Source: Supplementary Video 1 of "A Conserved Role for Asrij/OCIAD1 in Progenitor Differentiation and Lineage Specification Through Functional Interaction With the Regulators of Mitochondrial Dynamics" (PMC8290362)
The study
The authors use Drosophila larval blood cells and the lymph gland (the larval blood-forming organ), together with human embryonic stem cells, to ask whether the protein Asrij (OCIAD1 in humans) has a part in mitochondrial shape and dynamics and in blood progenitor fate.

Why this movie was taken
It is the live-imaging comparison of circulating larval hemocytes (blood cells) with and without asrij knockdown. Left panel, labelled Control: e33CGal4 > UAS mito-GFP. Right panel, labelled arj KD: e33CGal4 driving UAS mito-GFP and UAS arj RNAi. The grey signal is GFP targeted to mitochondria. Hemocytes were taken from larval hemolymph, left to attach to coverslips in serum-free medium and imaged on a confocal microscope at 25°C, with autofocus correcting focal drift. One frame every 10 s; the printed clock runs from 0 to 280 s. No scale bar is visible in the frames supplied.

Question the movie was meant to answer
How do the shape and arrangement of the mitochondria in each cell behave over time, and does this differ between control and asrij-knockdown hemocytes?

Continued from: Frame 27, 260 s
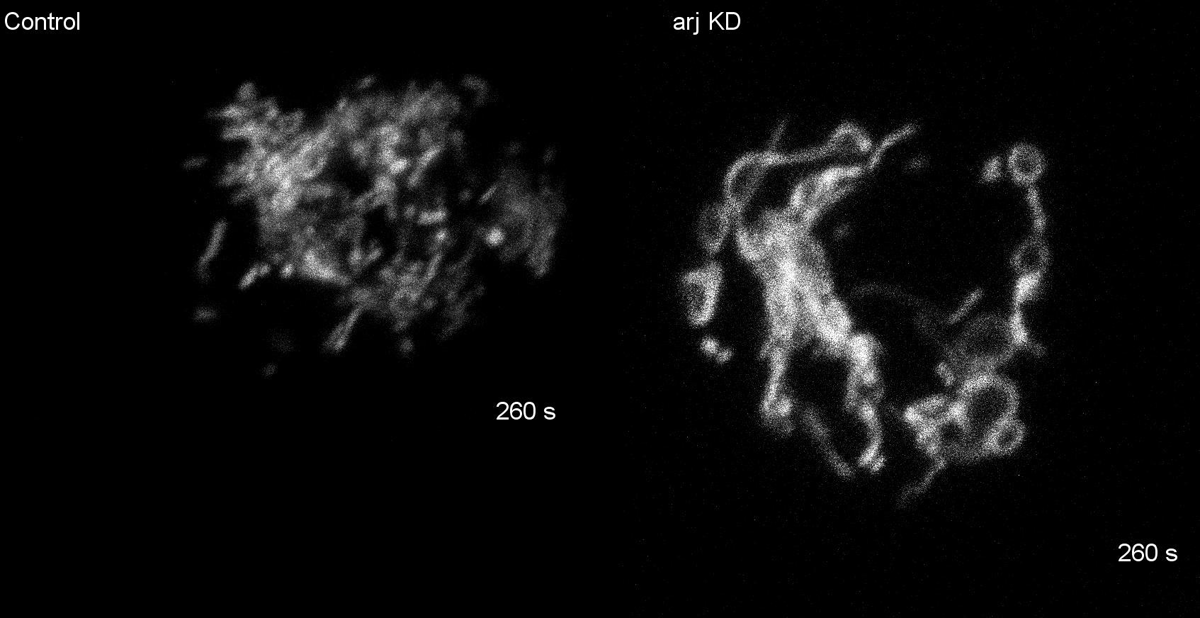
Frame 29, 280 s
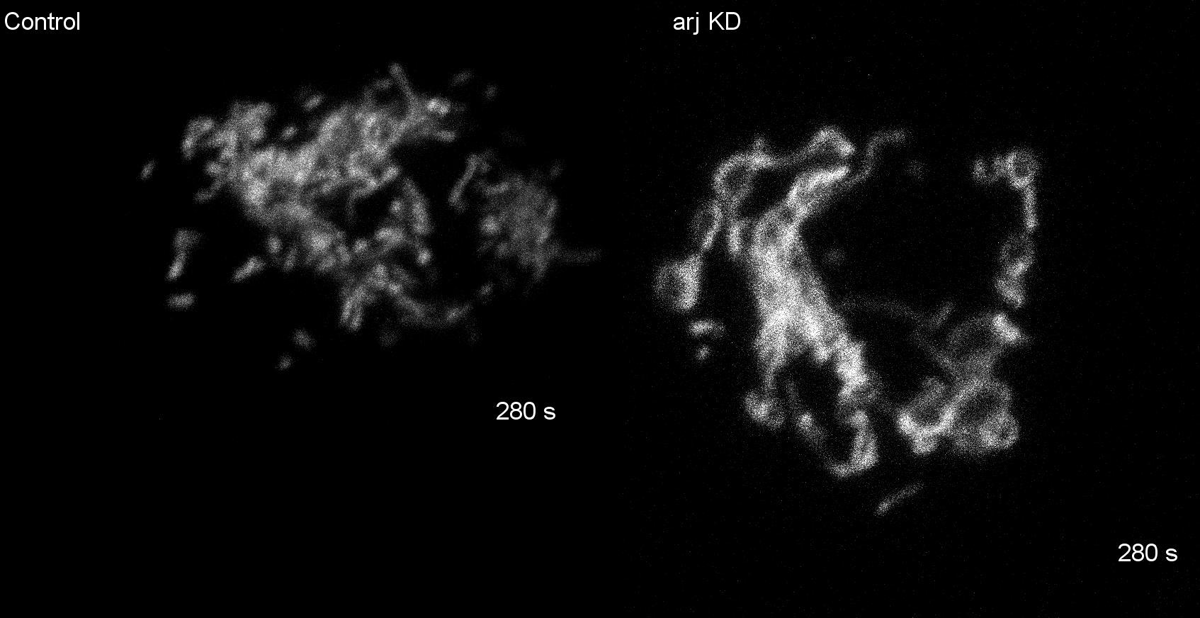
Division probably still operates in the knockdown cell. The thin tubule pushed out from the lower cluster is detached by 270 s and lies farther off as a straight rod at 280 s, which fits fission and transport, although an out-of-plane link is possible. Across the empty region, the chain parts again at the clump by 280 s, so the joining I noted was short-lived. The dim arc and bright rod look continuous at 270 s and still lie end to end at 280 s, so they are probably one bent tubule whose link dims or breaks, and its far tip now lies close to the mesh. Below the mesh, the loop's two arms rejoin at their base, but the outer arm's upper end stays apart from its former strand, so this tubule has probably changed partners.

Control rods vacate much of the clearing by 280 s, leaving a flank group set apart, with focus possibly contributing.

Over the whole movie, the knockdown cell keeps a more tubular, ringed layout that persists longer, yet remains mobile. Reduced fission remains plausible, but one cell per genotype without matrix-mixing measurements cannot establish altered rates. The control's mito-GFP also fades to under half its starting total against about four-fifths in the knockdown cell, through bleaching or loss of focus, so faint control links are the easier to miss.

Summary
Mitochondria in a hemocyte are moved, bent, joined and divided, and their layout reflects the balance of these processes, which in flies generally depends on Marf, Opa1, Drp1 and cytoskeletal motors. Mito-GFP shows both living cells rearranging throughout the 280 s.

The control cell starts with a packed mixture of short rods, dots and longer filaments. It shows filaments and a ring at 90 s, scattered rods at 130 s, rings again at 180 s and mostly short units by 280 s. Few mitochondria can be followed between 10-s frames.

The arj KD cell starts with long tubules, loops and a dense mesh beside a large, mostly empty region, and this plan survives to 280 s. Within it, links form and break: a thread spans the gap from 130 to 150 s and is gone by 160 s, a lower thread replaces it by 180 s, a loop nearly closes at 220 s and then changes partners, and a tubule detaches by 270 s. These are candidate fusions and fissions. Contact, overlap or tilt could explain many of them.

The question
The movie answers this partly. The control holds many short mitochondria and reshuffles within 10 s, as 60, 130 and 280 s show, though filaments and rings appear at 0, 90 and 180 s. The arj KD mitochondria are more tubular and ringed, and their layout persists longer, as 0, 90, 220 and 280 s show, while individual tubules stay mobile. Allowing for whole-cell shifts, successive images correlate at a median of 0.80 in the control (0.68–0.88) and 0.91 in the knockdown cell (0.88–0.94).

The difference fits reduced fission or excess fusion after Asrij loss, but apparent separations at 220 and 270 s suggest that division continues. Cell movement, focal change and stronger fading in the control could also lower its persistence. One cell per genotype, a single focal plane and no matrix-mixing measurement mean that altered fission or fusion rates are not demonstrated.

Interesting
1. The control's mitochondrial population shifts as a whole, most clearly at 90–100 s and 180–210 s, and leaves isolated rods behind on one side. An isolated round body, beyond the crowd at 0 s, moves the opposite way overall and lies among mitochondria by 220 s, so uniform stage drift is unlikely. The cell may be crawling or re-spreading, which could itself cause faster reshuffling, and the body may be a rounded mitochondrion within a thin, unlabelled margin. I am fairly sure of the shift and unsure of its cause. Imaging a membrane marker in many cells would test this.

2. Knockdown mitochondria include many rings by 130–220 s. These could be curled tubules, self-fused loops or hollow bodies, perhaps stressed by light. In other cells, mitochondria that lose membrane potential look like rings within 10 min, yet most are indented spheres without a true hole (PMC5762872). Here, one ring opens into a tubule at 210 s and is closed again at 220 s, which favours a curled tubule for that one, unless tilt explains it. I am confident about the ring outlines but not their nature. Fast 3D imaging, electron microscopy, a membrane-potential dye and varied light dose would separate these.

3. Knockdown tubules outline a smooth, empty region early, yet one extends far into it from 200 s, detaches and lies close to the mesh by 270–280 s. The region may be a nucleus or vacuole with mitochondria passing over or under it. I am fairly sure of the entry and unsure of the region's identity. DNA and vacuole markers in 3D would decide.

